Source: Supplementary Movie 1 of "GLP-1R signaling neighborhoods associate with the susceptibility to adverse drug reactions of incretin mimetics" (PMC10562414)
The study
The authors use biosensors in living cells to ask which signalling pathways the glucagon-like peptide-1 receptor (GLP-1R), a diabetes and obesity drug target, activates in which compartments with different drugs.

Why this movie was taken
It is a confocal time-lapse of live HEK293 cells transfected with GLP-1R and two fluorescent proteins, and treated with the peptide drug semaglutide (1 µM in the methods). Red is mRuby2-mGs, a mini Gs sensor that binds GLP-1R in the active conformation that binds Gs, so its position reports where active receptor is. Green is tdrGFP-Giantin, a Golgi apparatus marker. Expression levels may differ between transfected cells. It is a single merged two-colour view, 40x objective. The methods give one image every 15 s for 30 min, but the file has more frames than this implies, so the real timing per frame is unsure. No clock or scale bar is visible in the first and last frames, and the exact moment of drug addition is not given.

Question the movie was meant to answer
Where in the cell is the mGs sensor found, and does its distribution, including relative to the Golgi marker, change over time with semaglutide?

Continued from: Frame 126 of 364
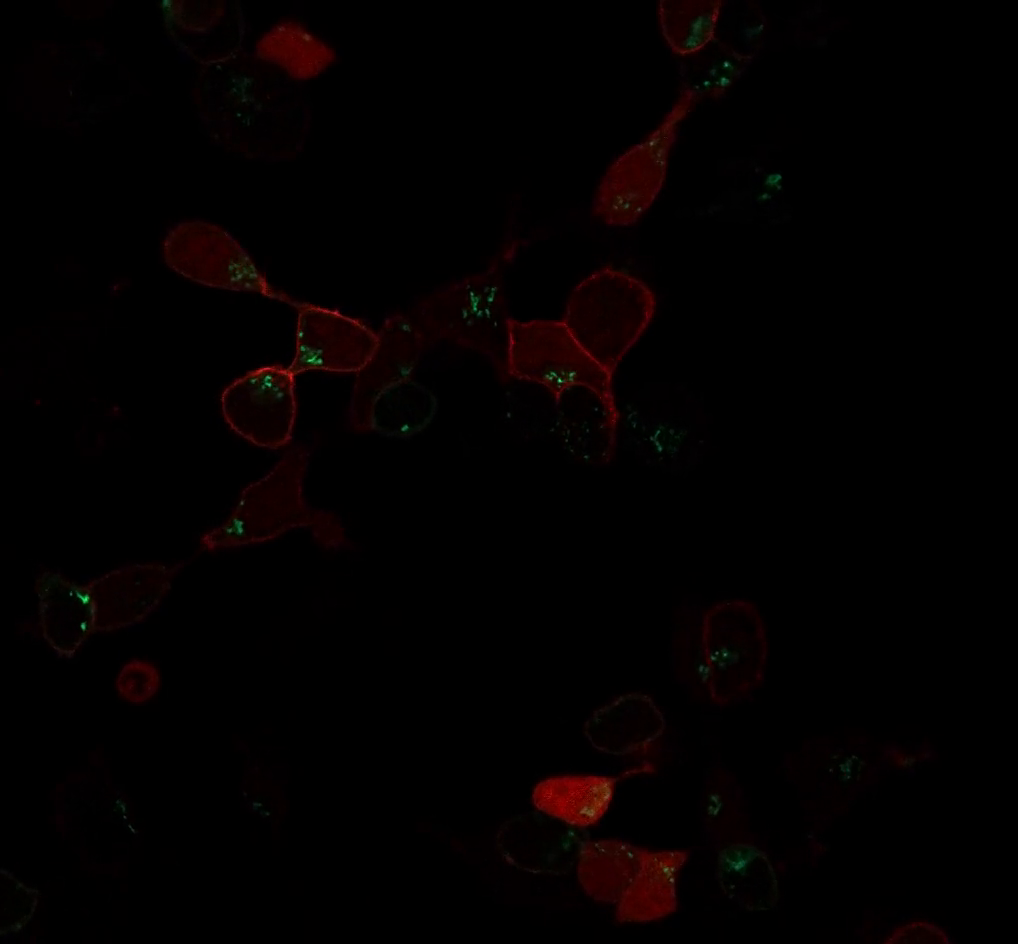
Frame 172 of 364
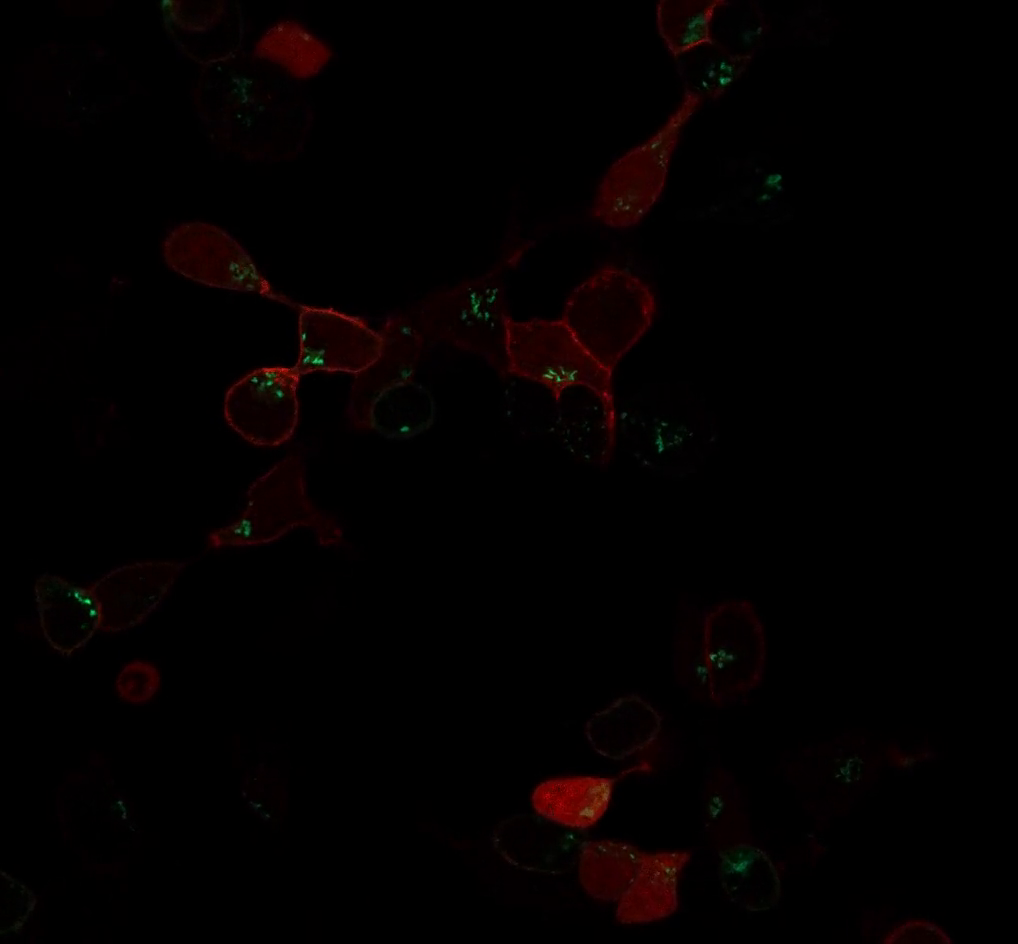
Active GLP-1R remains at the plasma membrane, but its distribution there is becoming uneven, and mini Gs is starting to build up at the Golgi region. In the upper-right cell of the central cluster, the mRuby2-mGs rim, thin and continuous at frame 126, roughens gradually from about frame 141. By frame 172 it is a patchy band with small spots on or just inside the free edge, and the contact with the central cell looks more beaded. Active receptor is probably gathering into clusters, perhaps at endocytic sites or in early endosomes; in other work, agonist-bound GLP-1R internalises and semaglutide recruits Gs strongly (PMC7921015). Membrane folds, or a focal plane now cutting the membrane at a slant, could look similar, and no spots are seen travelling inward.

In the central cell, sensor signal over the Giantin-marked elements rises by about 40% while the rest of its interior stays flat. Giantin brightens by only about 20%, so better focus can explain part of this but probably not all. The dim isolated cell keeps its sensor spots at the Golgi.

The lower cell of the joined pair rounds up further and shows more sensor beside its contact, near its Golgi. This is probably folded or obliquely cut contact membrane, since it does not follow individual Giantin-marked elements. Elsewhere rims persist, and the brightest cells remain filled.

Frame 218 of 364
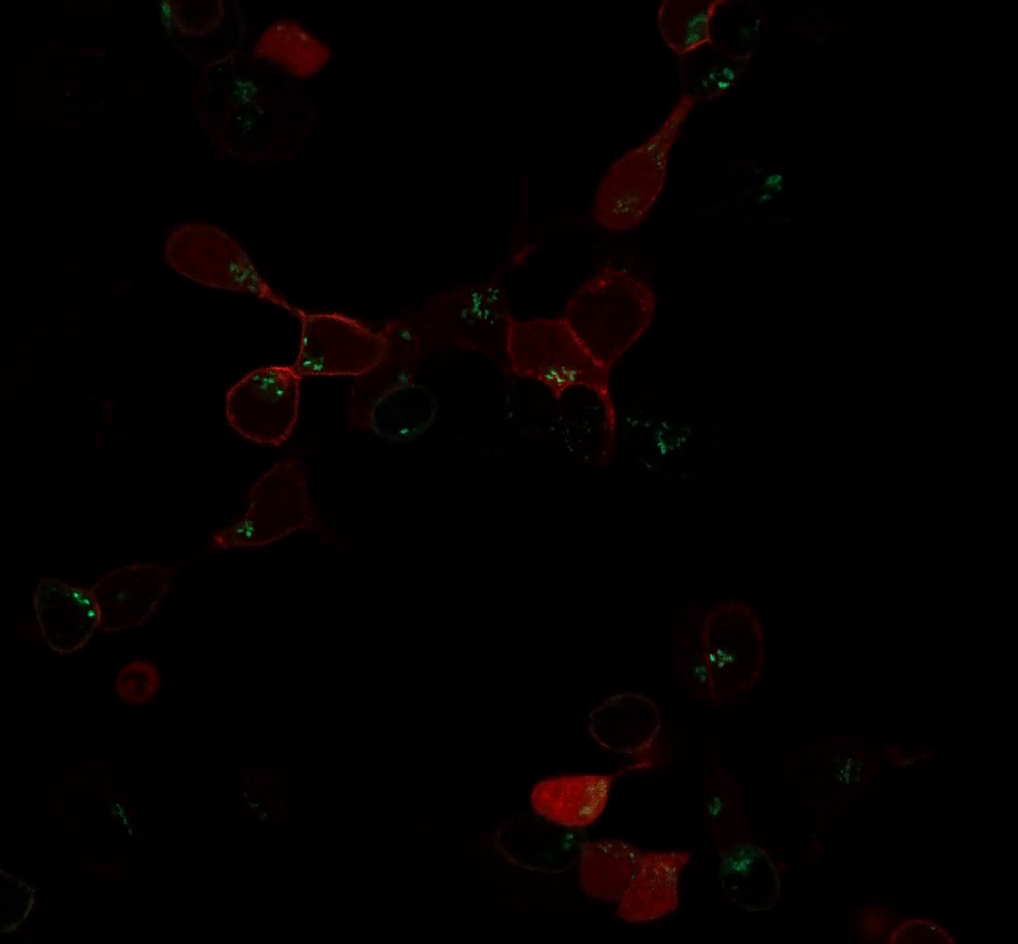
Mini Gs is now clearly accumulating at the Golgi region of the central cell, while GLP-1R still holds most of the recruited sensor at the plasma membrane. Since frame 172 the mRuby2-mGs signal over and between its Giantin-marked elements has grown by about 40%, with Giantin unchanged and the rest of the interior flat. A focus drift or a general rise in soluble sensor therefore explains it poorly; active receptor in the Golgi, or in endosomes packed around it, is the likelier cause. Small sensor-positive dots also lie beside this Golgi along the cell's lower edge. They may be endosomes, but none can be followed. The dim isolated cell's Golgi spots brighten too, although its Giantin also brightens.

In the upper-right cell of the central cluster, a small pointed projection stands at the apex from about frame 200, and bright patches sit just inside the free edge. Ruffled surface membrane probably explains part of this patchiness; receptor clusters or endosomes could explain the rest.

The lower cell of the joined pair holds its rim at about the same strength around a dark interior, arguing against large net loss of active receptor there. The elongated cell below gradually loses its far foot, probably by retraction or by leaving the focal plane. The spindle-shaped cell keeps a thin rim and much soluble sensor.

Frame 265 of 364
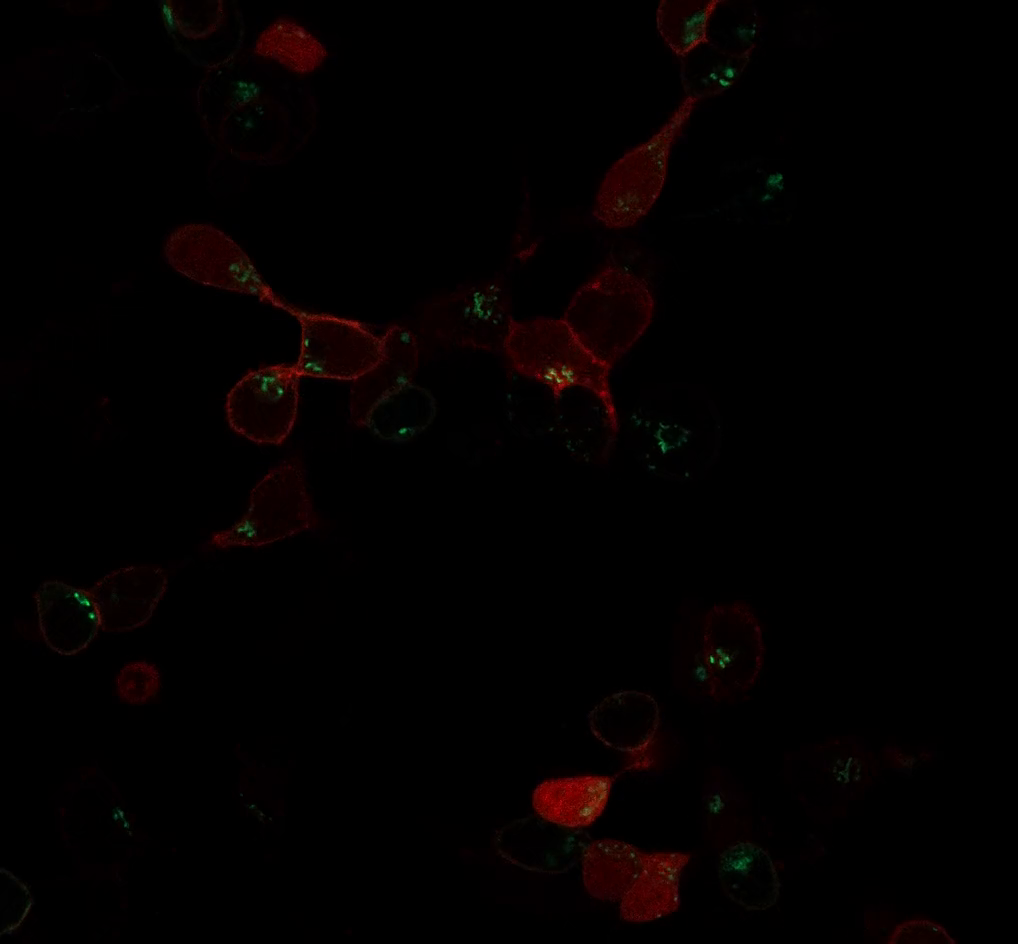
Mini Gs goes on building up at the central cell's Golgi region, while active GLP-1R also stays at the plasma membrane. The mRuby2-mGs signal over its Giantin-marked elements rises by roughly another quarter, with Giantin and the rest of the interior almost unchanged, so this is a steady gain rather than a brief focus fluctuation. Most of the Giantin-marked elements now carry sensor, and sensor also fills the space between them and the nearby cell edge. Golgi membrane and closely packed endosomes cannot be told apart.

In the upper-right cell of the central cluster, the upper rim spreads into a hazy, uneven band with a lasting bright patch on one shoulder, probably because the membrane there now slants through the focal plane. The pointed projection remains. A small sensor-positive spot sits just inside the cell's lower free edge from about frame 224 to 240, then is lost. It behaves like a vesicle or a transient fold, and its destination is not seen. A coarser image from frame 251 makes finer detail unreliable.

Below the central cell, the sensor-positive edge along its dim neighbours is thick and beaded, again probably from folded or overlapping membrane. The joined pair keeps strong rims around dim interiors, so no large net loss of surface active receptor is evident, and the elongated cell shows no clear Golgi gain yet.

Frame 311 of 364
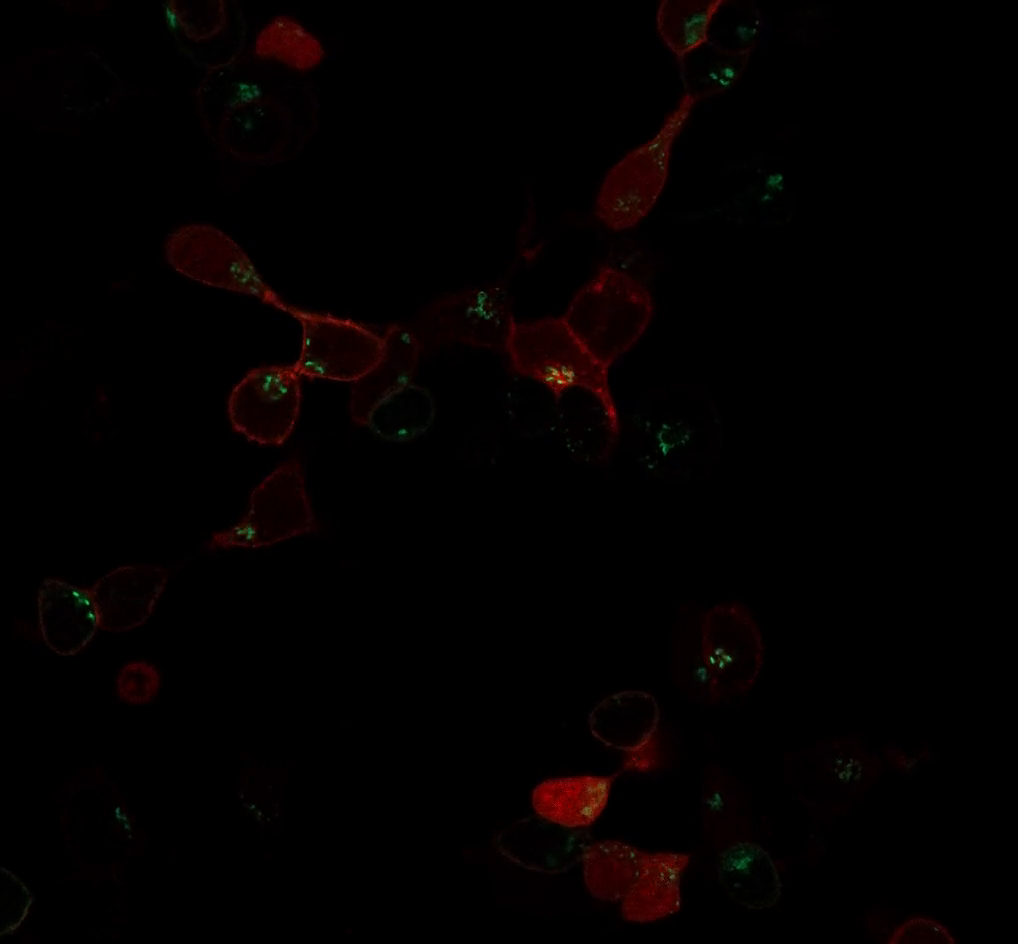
The Golgi-region pool of mini Gs keeps growing in the central cell and now appears in other cells, while active GLP-1R still holds sensor at the plasma membrane. In the central cell, mRuby2-mGs over the Giantin-marked elements gains about another quarter and has become one of the brightest sensor sites in the cell, with Giantin nearly constant. In the elongated cell below the pair, sensor over the Golgi rises by about 40% without a matching rise in Giantin, and the dim isolated cell's Golgi spots brighten clearly. Active receptor is therefore probably reaching the Golgi, or endosomes beside it, at different times in different cells. The upper cell of the pair and the spindle-shaped cell show no clear gain.

In the joined pair, rims remain strong around dim interiors but become more beaded, especially around the lower cell. The upper-right cell of the central cluster develops two brighter patches at or just inside its upper edge. Membrane folding, receptor clustering or endosomes could explain them; no vesicle can be followed inward, so a route from surface to Golgi is not established. The brightest cells remain filled.

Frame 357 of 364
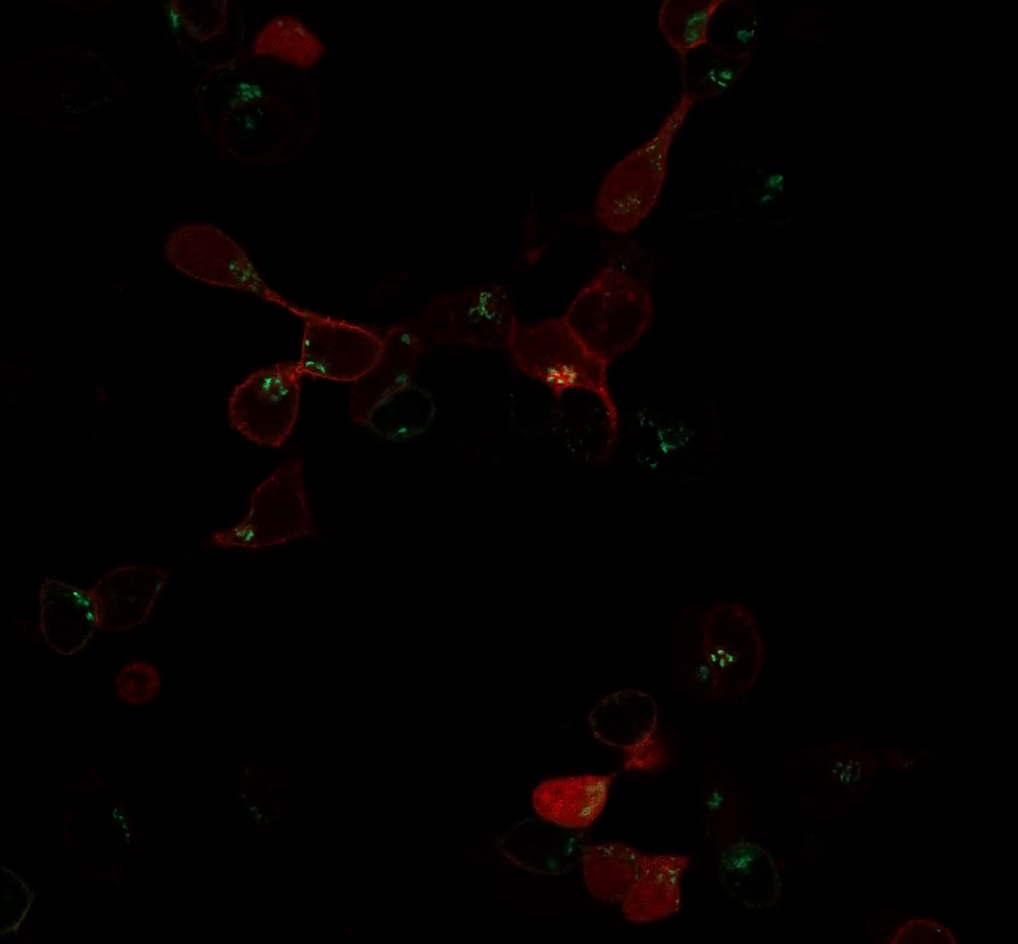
Mini Gs continues to concentrate at the Golgi region, most strongly in the central cell and now in several others, while active GLP-1R keeps sensor at the plasma membrane. Since frame 172 the central cell's mRuby2-mGs signal over its Giantin-marked elements has grown about 2.6-fold, whereas Giantin rose by less than a tenth and the rest of the interior stayed flat. This is hard to explain by soluble sensor or focus drift. The elongated cell keeps its gain, the dim isolated cell's Golgi spots stand out against an almost empty interior, and the central cell's dim neighbour and another dim cell farther right show smaller rises. Active receptor could be in the Golgi or in endosomes packed around it, which this resolution cannot separate. The upper cell of the pair, the spindle-shaped cell and the most strongly filled cells show no convincing gain, perhaps because free sensor masks it in some of them.

The upper-right cell of the central cluster keeps a few sensor-positive spots just inside its edge. They may be endosomes carrying active receptor, or membrane folds cut by the focal plane, and none can be followed to the Golgi. The joined pair keeps strong rims as its lower cell tapers toward the contact, so no large loss of surface active receptor is evident.

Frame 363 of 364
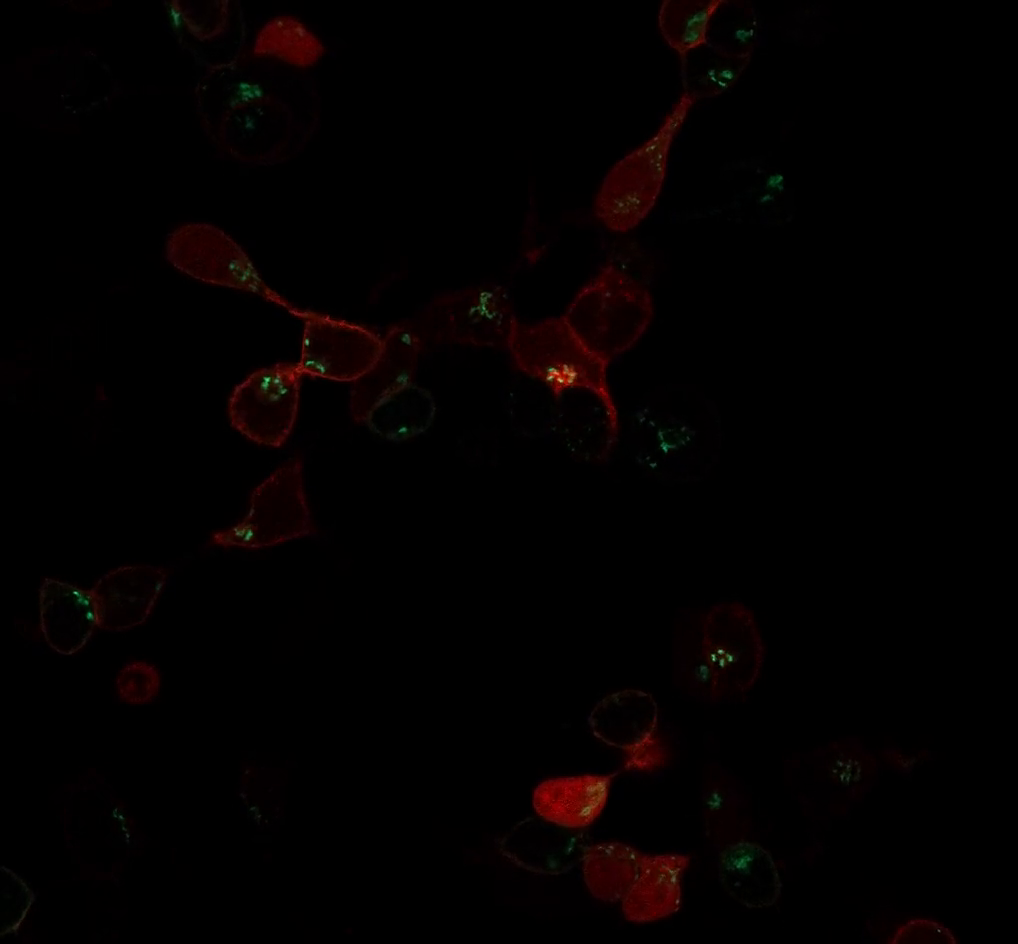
Active GLP-1R and mini Gs stay in their two-site arrangement to the end of the movie, with no new redistribution over this short interval. The mRuby2-mGs excess at the central cell's Golgi region persists and partly fills the gaps between Giantin-marked elements, rather than matching them exactly. That pattern would fit active receptor in endosomes packed among the Golgi stacks as well as receptor in Golgi membrane itself. Marker bleed-through adds only a little, because cells with bright Giantin but almost no sensor show little signal at their Golgi in the sensor channel.

Rims in the joined pair and central cluster remain strong, so surface receptor is still engaging mini Gs late in the recording. The spots inside the upper-right cell's edge barely move, giving no evidence of travel toward the Golgi. The movie therefore supports early, lasting activation at the plasma membrane, followed by a delayed, gradual Golgi-region enrichment that is strongest in the central cell and weaker in several others, by a route not seen.

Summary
GLP-1R opens a cytoplasmic pocket for Gs when semaglutide binds, and soluble mini Gs docks there, so mRuby2-mGs reports where Gs-binding receptor sits. Times are frame numbers, because the real interval is uncertain; the file appears to show each image twice, giving about 182 time points. At frame 1 the sensor filled most cells evenly, as expected with little active receptor. From about frames 3–5 it outlined the plasma membrane while the cytosol dimmed. A rounded bright compartment, probably the nucleus, drained much more slowly, so capture continued until roughly frames 126–172 in several cells. The brightest cells stayed filled, probably because sensor exceeded active receptor; they lost only about 15% of their signal, so photobleaching explains little of the draining.

Rims lasted to the end, although they became patchy and beaded from about frame 141. Meanwhile sensor built up at the central cell's Golgi region: hinted at by frame 126, rising by frame 172, clear by frame 218 and growing to the end. Smaller gains followed in several other cells. No vesicle could be followed inward.

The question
The movie largely answers it. mGs moves from a soluble pool to the plasma membrane early (frame 1 against frames 5 and 19) and remains there (frames 126–363). It then also accumulates, gradually, at the Golgi region. In the central cell the signal there grew about 2.6-fold between frames 172 and 357, while Giantin rose by less than a tenth and the rest of the interior stayed flat, so focus drift and bleed-through are poor explanations. The elongated cell (by frame 311) and two dim cells (by frame 357) gained sensor with little or no rise in Giantin; in the dim isolated cell both brightened. The spindle-shaped cell, the upper cell of the pair and the brightest cells showed no convincing gain. The resolution cannot separate Golgi membrane from nearby endosomes. Without a vehicle control or exact addition time, linking these changes to semaglutide is reasonable but not proven here.

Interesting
First, the Golgi signal lags the surface signal by more than 100 frames. In other work, mini G reached an overexpressed adenosine receptor at the Golgi about 5 s after the surface, when the ligand itself could enter (PMC5949987), whereas internalised TSH receptors travel to the trans-Golgi network and activate Gs late (PMC5585343). The long lag here probably favours slow delivery of receptor with peptide, but the route is unseen. Tagged receptor, labelled semaglutide and blocked endocytosis would test this.

Second, the probable nuclear pool empties slowly. In other work, mini G proteins without an export signal also fill the nucleus (PMC5949987). Slow recruitment may therefore reflect nuclear exit rather than receptor activation. A nuclear dye and a nuclear-excluded sensor would test this.

Third, Golgi enrichment differs between cells and does not simply follow sensor level: it is seen in the central cell, which keeps free sensor, and in the dim isolated cell, which has little. Receptor expression may decide, with free sensor masking the signal in filled cells. Tagged receptor with graded sensor expression would separate these.

